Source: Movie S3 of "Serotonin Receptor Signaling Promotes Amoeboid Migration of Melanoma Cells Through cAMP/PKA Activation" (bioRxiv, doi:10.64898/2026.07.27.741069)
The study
The authors use drugs, RNAi and FRET biosensors in cultured melanoma cells to ask whether serotonin receptor signalling has a role in bleb-based (amoeboid) migration under confinement.

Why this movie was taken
It is part of the biosensor tests of signalling after serotonin. Human A375 melanoma cells were transiently transfected with Eevee-AKAR, a FRET reporter of protein kinase A (PKA) activity. According to the text, cells were serum-starved, and serotonin (10 µM) was added at 5 min (300 sec). The image is a pseudocoloured FRET/CFP ratio; warmer colours mean higher PKA activity. Single panel, two cells in view although the caption says one. The printed clock runs from 0 to 4500 sec over 151 frames, about 30 s apart; a 'Serotonin' label is present in the last frame. No scale is given. The file is listed as Movie S3; the frames alone do not exclude Movie S4, which uses a ROCK reporter with the same treatment.

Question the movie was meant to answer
Does the PKA reporter signal change after serotonin is added, and if so when, where and in which direction?

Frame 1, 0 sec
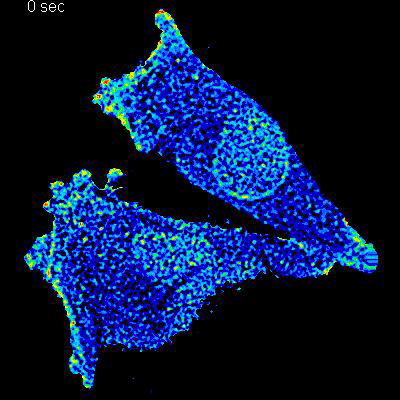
These are two human A375 melanoma cells expressing Eevee-AKAR, a single-chain reporter carrying a PKA substrate and a phosphopeptide-binding domain. When PKA phosphorylates the substrate, the chain folds and the FRET/CFP ratio rises; phosphatases reverse this, so the ratio reads the balance of kinase and phosphatase. Serotonin could push it either way: Gs-coupled receptors (5-HT4, 5-HT6, 5-HT7) raise cAMP, which frees PKA's catalytic subunits, whereas Gi-coupled 5-HT1 receptors lower cAMP. Gq-coupled 5-HT2 receptors act mainly through calcium and PKC. Serotonin arrives at 300 sec, so this frame is baseline, and I take the reporter to be the PKA one, as listed.

In the serum-starved cells, PKA activity appears low through most of the cytoplasm. Both cells are spread and elongated, with broad, knobbed fronts and narrow tails that meet, so they look adherent rather than rounded and blebbing. The ratio is higher along the fronts and at the tips of protrusions. In other migrating cells PKA is enriched at leading edges, so this may be real, but thin margins give little fluorescence and make ratios unreliable. A modest rise over the rounded, rimmed area in one cell, probably its nucleus, could reflect local activity or uneven reporter signal there.

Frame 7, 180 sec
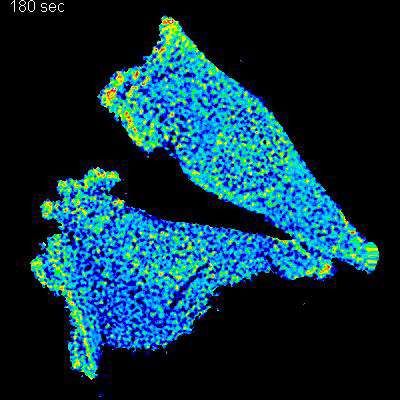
PKA reporter activity rises through both cells almost together, but two minutes before the stated serotonin addition. The ratio changes little until 120 sec, then climbs at 150 sec and again by 180 sec. Cytoplasm, fronts and probable nuclei all gain; the cytoplasm gains more than the rounded nuclear areas, so these stand out less, while the fronts stay among the highest regions.

A cell-wide step within a minute fits Gs-coupled receptors making cAMP, which diffuses quickly and frees PKA catalytic subunits throughout the cytosol. The study reports that serotonin activates PKA in A375 cells through 5-HTR7, a Gs-coupled receptor, so a serotonin response is the leading explanation if the drug arrived earlier than printed. The rise begins five frame intervals in, which would be exactly 5 min if frames were a minute apart rather than 30 s, but that is a guess. A medium disturbance acting on the cells is the main alternative; a large focus or stage jump is less likely, because the cell outlines neither shift nor change area with the rise.

The cells remain spread, and their knobbed fronts remodel and pull back slightly, with no conversion to blebbing.

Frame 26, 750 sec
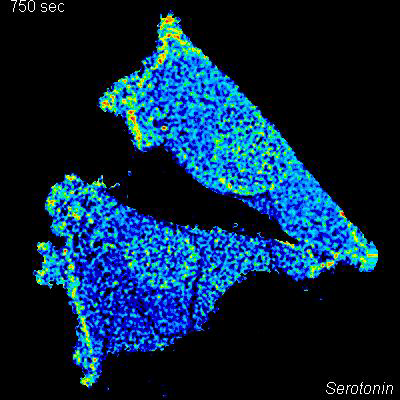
PKA reporter activity takes no further step when the serotonin label appears at 300 sec. Both cells are already at the raised level, and a slow fall runs through the labelled time without a break. In the study's ROCK-reporter movie, with the same treatment and clock, the ratio rises in the very frame where the label appears. So the step at 150 sec is probably this pair's serotonin response, with the printed clock or label misplaced, but the frames cannot prove it. If the label is right, these cells gave no response and the step had another cause.

The two cells come down at different rates: by 750 sec the lower cell has lost more than half of its rise and the upper cell only about a quarter. A common focus, background or illumination change would not easily do this. It would fit neighbours that differ in receptor desensitization, phosphodiesterase or phosphatase activity, all of which are guesses. The rounded, probably nuclear areas stand out again as the surrounding cytoplasm falls, and the fronts also drop while staying high.

Knobs at the lower cell's front extend, retract and merge into a rounder lobe, while both cells stay spread.

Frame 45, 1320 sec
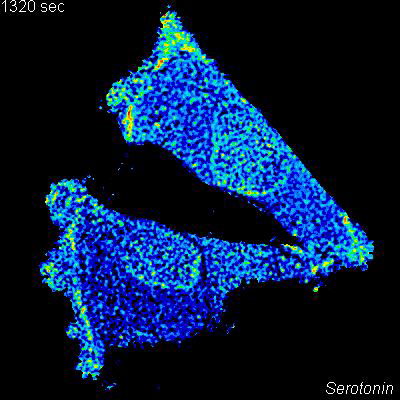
PKA reporter activity keeps falling smoothly in both cells, at different rates. By 1320 sec the lower cell is nearly back to its level before the rise, whereas the upper cell still holds somewhat under half of its gain. No second rise appears.

This looks like the recovery phase of one transient: cAMP probably falls as receptors desensitize and phosphodiesterases work, and phosphatases then reverse the reporter. A Gi-coupled receptor could add to the fall, and acceptor bleaching could lower both cells, though bleaching under shared illumination would not by itself explain such different rates. Vehicle-treated cells would be needed to separate these.

The probable nuclei are more sharply outlined because they stay above the fallen cytoplasm. Slow nuclear dephosphorylation is possible, but many versions of this reporter carry a nuclear export signal, so sparse reporter there could also bias the ratio. The fronts have weakened overall but remain above the cell bodies, apart from a hot streak persisting beside the upper cell's side protrusion.

That protrusion shortens and rounds, while the lower cell's knobs keep extending and withdrawing. Both cells stay spread, so the falling reporter activity brings no switch to blebbing here.

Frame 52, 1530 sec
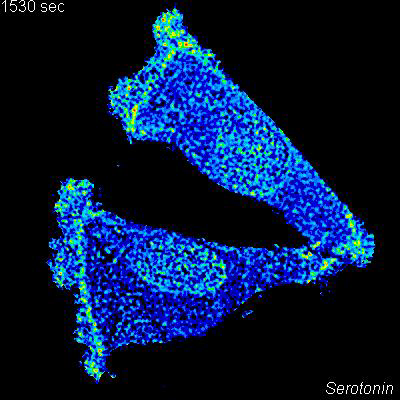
The two cells have reached different stages of recovery. The lower cell's PKA reporter ratio is back at about its level before the rise, while the upper cell still keeps about a third of its gain and continues to fall slowly in both cytoplasm and probable nucleus. Kinase and phosphatase may therefore be near their resting balance in one cell but not in its neighbour. Much of the cytoplasm is near the bottom of the ratio scale, which could hide a small further loss. The fronts remain highest, though the upper cell's strongest streak fades.

The lower cell's probable nucleus moves steadily toward the tail, by about a fifth of its length in 3.5 min, and its raised ratio travels with it. This ties the contrast to that compartment rather than to uneven illumination, without separating real PKA activity from sparse reporter. Actomyosin flow or cytoskeletal tension probably moves it; as the front also pulls back slightly, this is not clear forward migration.

The lower cell's notched side straightens into a smooth taper, and the upper cell's tip broadens into a knob. Adhesion and cortical tension are probably redistributing, still without a switch to blebbing.

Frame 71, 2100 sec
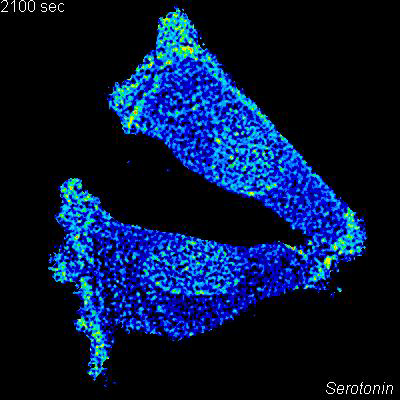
PKA reporter activity is still declining slowly rather than holding a plateau. The upper cell falls from about a third to about a fifth of its earlier gain, and its probable nucleus falls with its cytoplasm; the lower cell has slipped slightly below where it began. No second rise appears. Return to a resting kinase-phosphatase balance explains the upper cell's change, but a drop below the starting level needs something more, such as acceptor bleaching, a truly lower PKA activity, or Gi signalling. These cannot be separated here. The fronts still read highest, although their brightest streaks come and go.

Shape changes continue meanwhile. The lower cell's body margin withdraws from one corner of its front, leaving that corner as a narrow arm, probably still anchored by adhesions. Its probable nucleus shifts farther tailward while its tail thickens, and the joined tail ends draw inward. Actomyosin contraction with weakening rear adhesion could do this. The upper cell's tip knob widens into a broad-based lobe, and both cells stay spread without rounded blebs.

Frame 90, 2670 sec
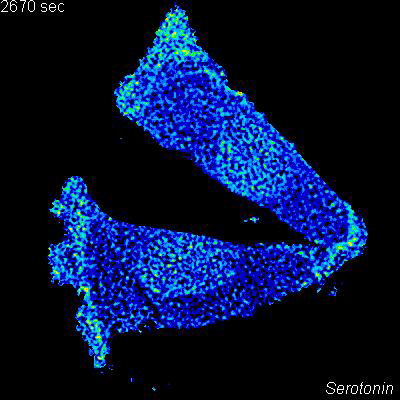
The upper cell's PKA reporter ratio has now come almost all the way down to its level before the rise, about half an hour of clock time after the lower cell was nearly there by 1320 sec would be too long, but more than 20 min later than its neighbour. The lower cell changes little and sits slightly below its starting level. No second wave of kinase activation appears. The bright streaks along both fronts flicker, and their weakness now does not establish a fall.

The cells keep remodelling while the ratio hardly changes. At one corner of the lower cell's front, the lobe splits into knobs, which merge within a few minutes and then reshape again, as local actin assembly and retraction could produce. Its narrow arm shortens, its bulging side flattens and its tail fills out, so tension is probably redistributing the cell body between anchored ends. Its probable nucleus has stopped moving tailward and edges back toward the front, so that earlier shift was not a continuing migration. The upper cell's side protrusion draws in and rounds, while the margin beside its tip fills out. Neither cell rounds up or switches to overt blebbing.

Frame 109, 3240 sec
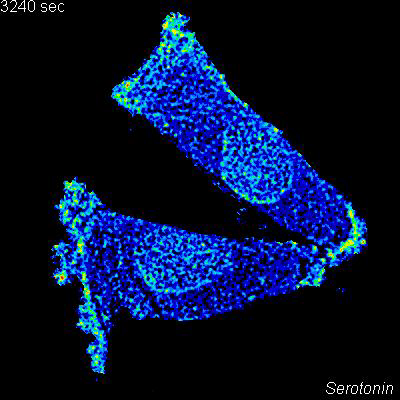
Both cells' PKA reporter ratios are now at or slightly below where they began, still drifting down very slowly in cytoplasm and probable nuclei alike, with no new cell-wide response. The earlier activation has therefore fully reversed; the small continuing loss could be bleaching or a real fall in activity. The fronts and the joined tails carry the strongest signal, but their streaks and hot spots come and go. A hot knob on the lower cell's shrinking middle lobe sits on a thin, dim margin, where ratio noise is as likely as local PKA activation.

The cells are mostly thinning and withdrawing between points that stay put. The lower cell's middle lobe reduces to small knobs, and its body margin pulls away from the arm at the corner, exposing more of it and reversing the earlier shortening. Its probable nucleus moves slightly toward the front, while the upper cell's lies a little closer to the tail. The upper cell's tip narrows and draws back, its flanks become concave and its side protrusion sharpens. Cortical actomyosin tension between persistent adhesions would produce such arcs. Both cells remain spread, so this is adherent remodelling without a switch to blebbing.

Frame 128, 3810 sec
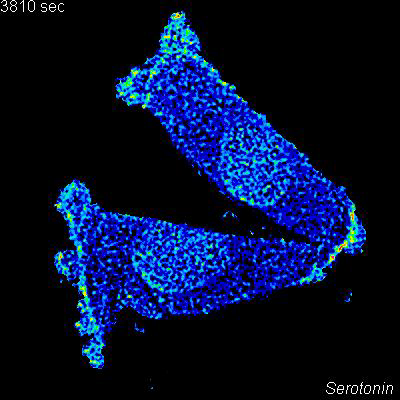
PKA reporter activity stays near or below its starting level, with no late wave of kinase activation. The ratio dips at 3600 sec in a single frame, in both cells and in cytoplasm, probable nuclei and margins alike, then only partly recovers. A drop so sudden and uniform is more likely a small optical change than signalling, so the slightly lower level afterward should not be read as PKA inhibition.

The hot knob on the lower cell's front was gone in the next frame, 30 s later on the clock, while the knob itself persisted; that favours ratio noise over a stable PKA domain. The streak along the joined tails recurs in the same place but varies in strength; this thin contact could hold real PKA activity or simply bias the ratio.

Remodelling is confined mostly to cell ends. The lower cell's corner arm thins at its tip, then rounds back into a knob, while its middle lobe and upper corner become rounder. The upper cell's side protrusion blunts as its tip rounds into a knob. Local actin turnover and cortical tension probably drive this. Some knobs could be small blebs, but without an actin or membrane marker they cannot be told from ruffles, and both bodies stay spread.

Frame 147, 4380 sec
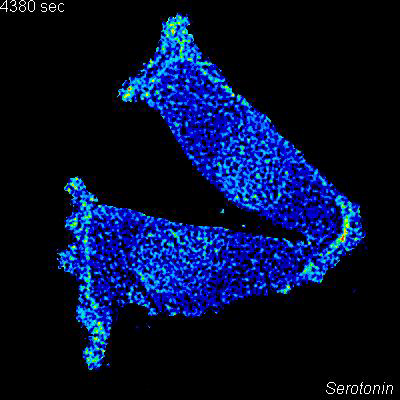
PKA reporter activity is flat in both cells over this interval, slightly below its starting level. The probable nuclei lose and regain their outlines without a lasting ratio change, which looks like flicker rather than nuclear signalling.

The joined tails keep a strong streak throughout, steadier than the hot knobs at the fronts. By the end it lies inside the tail margin, with lower-ratio cytoplasm beyond it, so noise at the outermost thin edge is a less complete explanation. Local PKA activity at the contact is possible, but the study's ROCK reporter shows similar lines just inside the margin of another cell, even before serotonin. A shared cause, such as a step in cell thickness or slight channel misalignment, is therefore at least as likely.

The lower cell's upper knob briefly appears cut off from the body, then reconnects as a narrow arm; its neck probably thinned below detection rather than severing. The lower corner arm narrows and widens again, while the upper cell's side protrusion tapers. Actin turnover and contractile tension probably drive these changes, and both bodies remain spread without overt blebbing.

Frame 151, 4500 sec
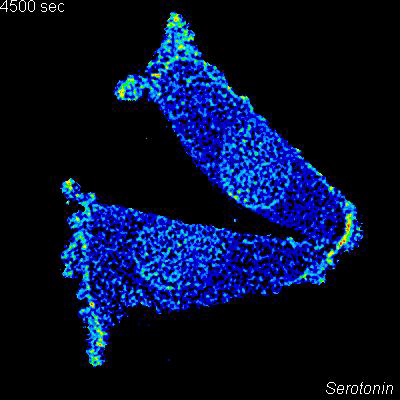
PKA reporter activity ends flat and slightly below its starting level in both cells, with only flicker in the cytoplasm and probable nuclei. Over the whole movie PKA shows one cell-wide activation, the rise at 150 sec, and then a return that took longer in the upper cell than in the lower. That form fits a transient Gs response, in line with the study's report that serotonin activates PKA through 5-HTR7 in these cells, but the printed label comes after the rise, so this recording alone cannot tie the activation to the drug. Nothing in it requires Gi inhibition. The joined tails keep their strong streak just inside the margin, still either local PKA activity or an optical bias at the contact.

The upper cell's tapered side protrusion swells over about a minute into a round knob on a narrow neck, as it had done before near 4050 sec. This could be a small bleb, or cytoplasm gathering as the protrusion's base constricts. The lower cell's body partly fills the notch beside its corner arm, while its middle lobe flattens. Both bodies stay spread, still without overt cell-wide blebbing.

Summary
Eevee-AKAR reports the balance between PKA phosphorylation and phosphatase reversal. In these two melanoma cells the ratio began low in the cytoplasm and higher at the fronts, then stepped up through cytoplasm, fronts and probable nuclei of both cells at 150–180 sec. It fell again without a break at 300 sec, where the serotonin label appears. The lower cell lost half its rise by about 690 sec and reached its starting level near 1740 sec; the upper cell took until about 1200 and 3100 sec. Both then drifted slightly below the start and were flat from about 3800 sec.

Meanwhile both cells stayed spread but drew in, the lower cell losing about a quarter of its visible area and the upper about a sixth, although loss of dim margins may add to this. Knobs extended, merged and withdrew, probably through actin turnover and contractile tension between adhesions. At 4500 sec the upper cell's side protrusion ended in a round, necked knob, possibly a small bleb, but neither cell body switched to overt blebbing.

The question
The movie answers this partly. The PKA reporter does change: it rises throughout both cells and then slowly reverses. The timing is the problem, because the rise starts at 150 sec on the printed clock, before the label at 300 sec, and nothing steps at the label. The caption and text report serotonin-induced PKA activation through 5-HTR7, with forskolin giving a similar rise, and in the ROCK-reporter movie the response and label coincide. The rise here is therefore probably the serotonin response, with the clock or label misplaced; frames a minute apart would put it at 5 min. That is an inference. If the label is right, serotonin produced no visible increase and the rise has another cause. The later fall is most simply recovery, and does not show Gi inhibition.

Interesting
1. The two neighbours rose together but recovered at different rates. They may differ in receptor desensitization, phosphodiesterase or phosphatase activity. I am confident of the difference, not its cause. Phosphodiesterase inhibitors, vehicle-only recordings and a phosphorylation-dead reporter, which in earlier AKAR work did not respond to forskolin [PMC3980114], would test this.

2. A strong streak at the joined tails stood out increasingly late, patchy at 2100 sec and continuous by 3810 and 4500 sec. It could mark PKA anchored at a cell contact or retracting rear. However, the ROCK reporter shows similar lines just inside another cell's margin before serotonin, so thickness or channel alignment may make it. Separate channel images and disruption of PKA anchoring would help.

3. The lower cell's probable nucleus moved tailward between 1320 and 2100 sec, by about a third of its length, and had come roughly halfway back by 3810 sec, while the upper cell's moved slightly tailward after 2100 sec. Shifting actomyosin tension could reposition them without net migration. I am fairly confident of the movement, but not of nuclear PKA activity. A DNA dye with myosin inhibition would test the movement, and a nuclear-targeted reporter the activity.

